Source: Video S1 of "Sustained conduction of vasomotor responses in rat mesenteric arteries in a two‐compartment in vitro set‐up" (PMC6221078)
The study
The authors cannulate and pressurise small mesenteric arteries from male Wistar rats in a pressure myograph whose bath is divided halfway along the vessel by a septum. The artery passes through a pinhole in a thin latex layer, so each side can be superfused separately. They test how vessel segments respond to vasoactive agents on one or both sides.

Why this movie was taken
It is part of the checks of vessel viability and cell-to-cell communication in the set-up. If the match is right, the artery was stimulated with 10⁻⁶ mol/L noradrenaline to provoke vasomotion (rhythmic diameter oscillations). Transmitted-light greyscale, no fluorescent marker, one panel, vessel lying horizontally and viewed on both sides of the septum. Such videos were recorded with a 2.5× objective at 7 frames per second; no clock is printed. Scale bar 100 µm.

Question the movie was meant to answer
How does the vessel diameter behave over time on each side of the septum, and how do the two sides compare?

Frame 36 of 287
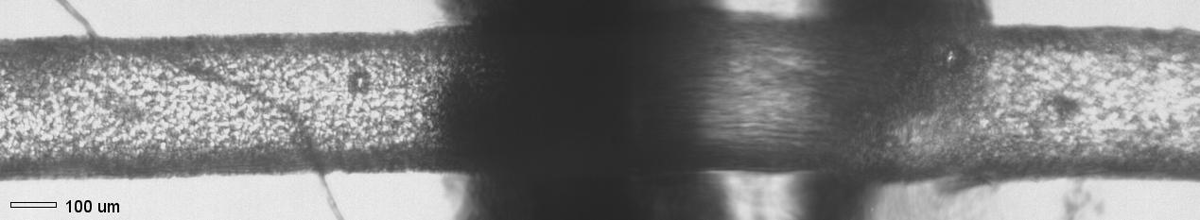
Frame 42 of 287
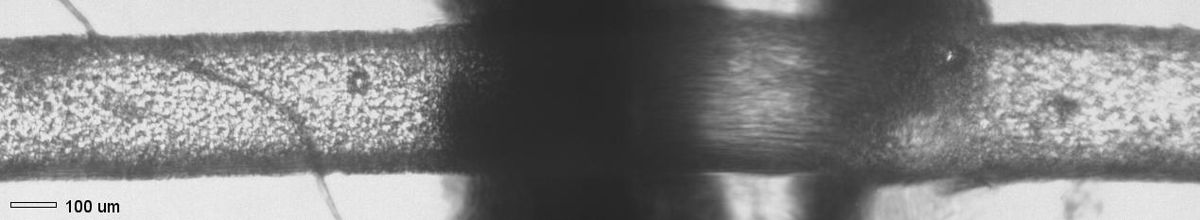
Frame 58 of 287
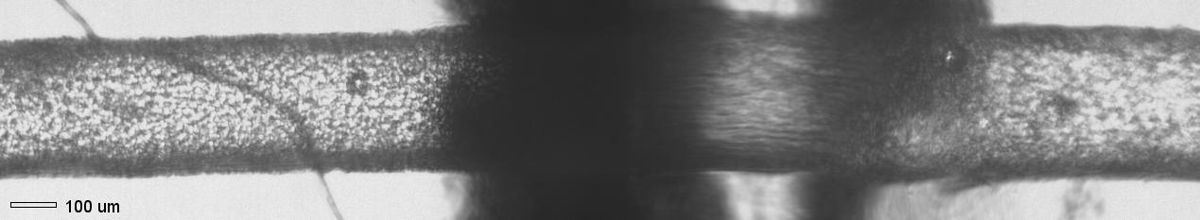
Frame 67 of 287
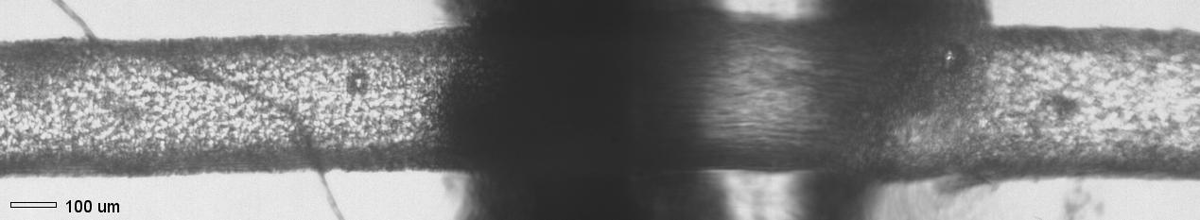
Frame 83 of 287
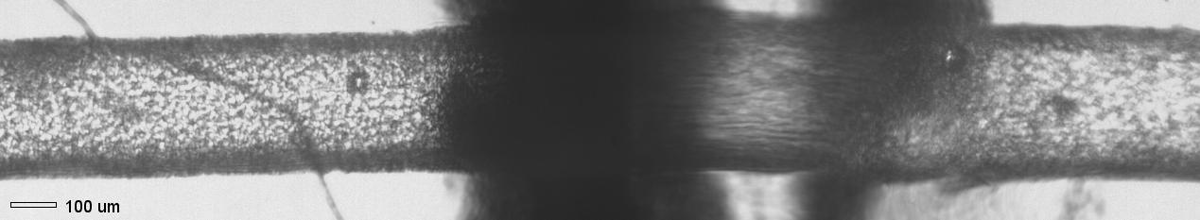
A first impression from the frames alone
The two segments swap order: the right trails at first and leads at the end. Seen: the right turns about 2 frames after the left in the first cycle (peaks near 47 and 45), with it near frame 92, and 2-3 frames before it at the end (272 versus 274-275). The mean periods differ by only about 2% (roughly 45 versus 46 frames). A shared periodic pressure change or a fixed one-way conduction delay predicts a constant order. Inference: the muscle on each side keeps its own rhythm, and coupling through the pinhole is absent, too weak, or still settling. This matters because the movie probably served as a check of cell-to-cell communication: similar rhythms on both sides look synchronous by eye yet do not prove conduction. The slip is about a tenth of a cycle, and each turn is timed to about one frame.

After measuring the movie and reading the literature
Two halves of an artery drift in rhythm
In a rat artery passing through a dividing wall, the two sides pulse at rates about 2% apart, so the right side starts about a third of a second late and ends about as far ahead, although the published paper calls the two sides simultaneous.

What is missing first: nothing in this paper's movies tests the cause. There is no gap-junction blocker during vasomotion, no one-sided noradrenaline and no clip longer than six cycles. The mechanism is therefore inference.

The observation itself holds. I tracked the outer wall on both sides of the septum in every frame. The right side turns about 2.5 frames after the left at the start, coincides with it near frame 112 and turns about 2.7 frames before it at the end. All 20 of 20 right-hand positions show the reversal, and six non-overlapping windows fall steadily from +2.6 to -2.8. Peaks, mid-line crossings and each edge alone agree. A null simulation gives no drift and imposed drifts are recovered. The rates differ by about 2%.

It repeats in the one other suitable movie, apparently a different artery: +2.0 to -4.0 frames on upper edges, +0.8 to -3.9 on lower edges. That file is a 184-frame clip played twice, so only one pass counts. The count is 2 of 2. Two drug-response movies have faint fast oscillations that could not decide the matter.

A shared pressure oscillation or a fixed delay cannot be the sole cause. The first reader's wider inference, that coupling is absent, weak or settling, remains open. The change is spread along the vessel, with intermediate phase between parts of the septum and a gradient growing within the right segment, and both clips stay within about an eighth of a cycle of synchrony. This favours weakly coupled local oscillators. Against that, the septum-window edge may be pulled by its neighbours, the second clip does not slow at its end, neither clip levels off, and synchronous-looking clips may have been selected. Both drifts run in the same direction, so a common set-up cause such as different compartment conditions is possible.

The paper reports synchronization, takes it as intact communication and gives a wave speed of at least 2 cm/s. Figure 2D shows this field and calls the peaks simultaneous; Figure 4D hints at the slip once one knows of it. The three supplementary figures do not address vasomotion. Over 2.8 mm, 2 cm/s allows about one frame of delay; the measured delays exceed this at both ends and reverse sign.

Locally paced, imperfectly synchronised vasomotion is known, so this is a new case of a known kind. Its value is a caution: similar rhythms on two sides do not prove conduction. The paper's conducted phenylephrine and acetylcholine responses are separate evidence and are not challenged.

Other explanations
1. Coupling through the pinhole absent, two free oscillators (about 25%). For: near-linear drift in s006, no plateau in either clip. Against: both clips stay near in-phase (but authors may have chosen such clips), intermediate phase in the septum window. Not excluded.
2. Locked pair still settling to a new offset after drug addition (about 20%). For: smaller last step and rising right-side baseline in the main movie. Against: no plateau; s006 does not slow at the end. Needs a longer record.
3. Shared pressure oscillation or one fixed conduction delay as the sole cause. Excluded by the reversal; a shared component added to local rhythms is not excluded.
4. Edge, baseline, debris or display artefact (under 3%). Against: both edges, extrema, crossings, four thresholds in s006 and the null simulation agree.
5. The same direction of drift in both movies could hint at a common set-up cause, such as different superfusion or temperature of the two compartments setting the rates; with two movies chance gives this half the time. Untested.

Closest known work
Nearest: PMC6221078 (source, opened): the same two vessels, called synchronous. What is left as new is the measured reversing delay and rate mismatch in 2 of 2 of its vasomotion movies.
PMC13198173 (review, passages opened): cites Colantuoni 1984, oscillations local to arteriolar segments and not globally synchronised; Widmer 2008, upstream sites leading; Jacobsen 2007, model of smooth-muscle synchronisation. Same idea of local oscillators; the passages read give no two-sided isolated artery with reversing lag.
PMC7600536 (passages opened): isolated lymphatics, entrained waves usually starting at vessel ends, several pacemakers without connexin45. Same logic; different vessel.
PMC9113743 (passages opened): kidney flow, phase waves and phase difference growing with distance; a network, not one vessel.
PMC7418934 (passages opened): rat mesenteric vasomotion under phenylephrine, mechanism.
PMC5365106 (passages opened): varied vasomotion in rat retinal vessels.
PMC6169741 (not opened, abstract opening only): conducted calcium waves in 3 mm rat mesenteric arteries.
The search covered open titles and abstracts only; older rat mesenteric vasomotion work outside it may be closer.

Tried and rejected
Trend or noise as cause (null). A single bad edge or position. Looping or duplicates in the main movie. The jump of delay in s006 near frame 184 is a loop splice: frames 185-368 repeat 1-184 with about 0.02 grey-level difference. The first s006 measurement used only 8 right diameter columns and its bottom edges gave scattered values; re-tracking at other thresholds repaired this. At threshold 130 no right column in s006 passed. Slowing drift as proof of coupling: dropped, since s006 does not slow at its end. s004 and s008 as further tests: s008 left shows a rhythm of about 3.2 kept frames that is not matched by a clear one on the right (left-right correlation 0.22), and s004 right shows 5.2 frames with nothing clear on the left (-0.04), but contrast, faintness and sampling (every second frame in s008) prevent a conclusion. Septum-edge position gave no usable phase.

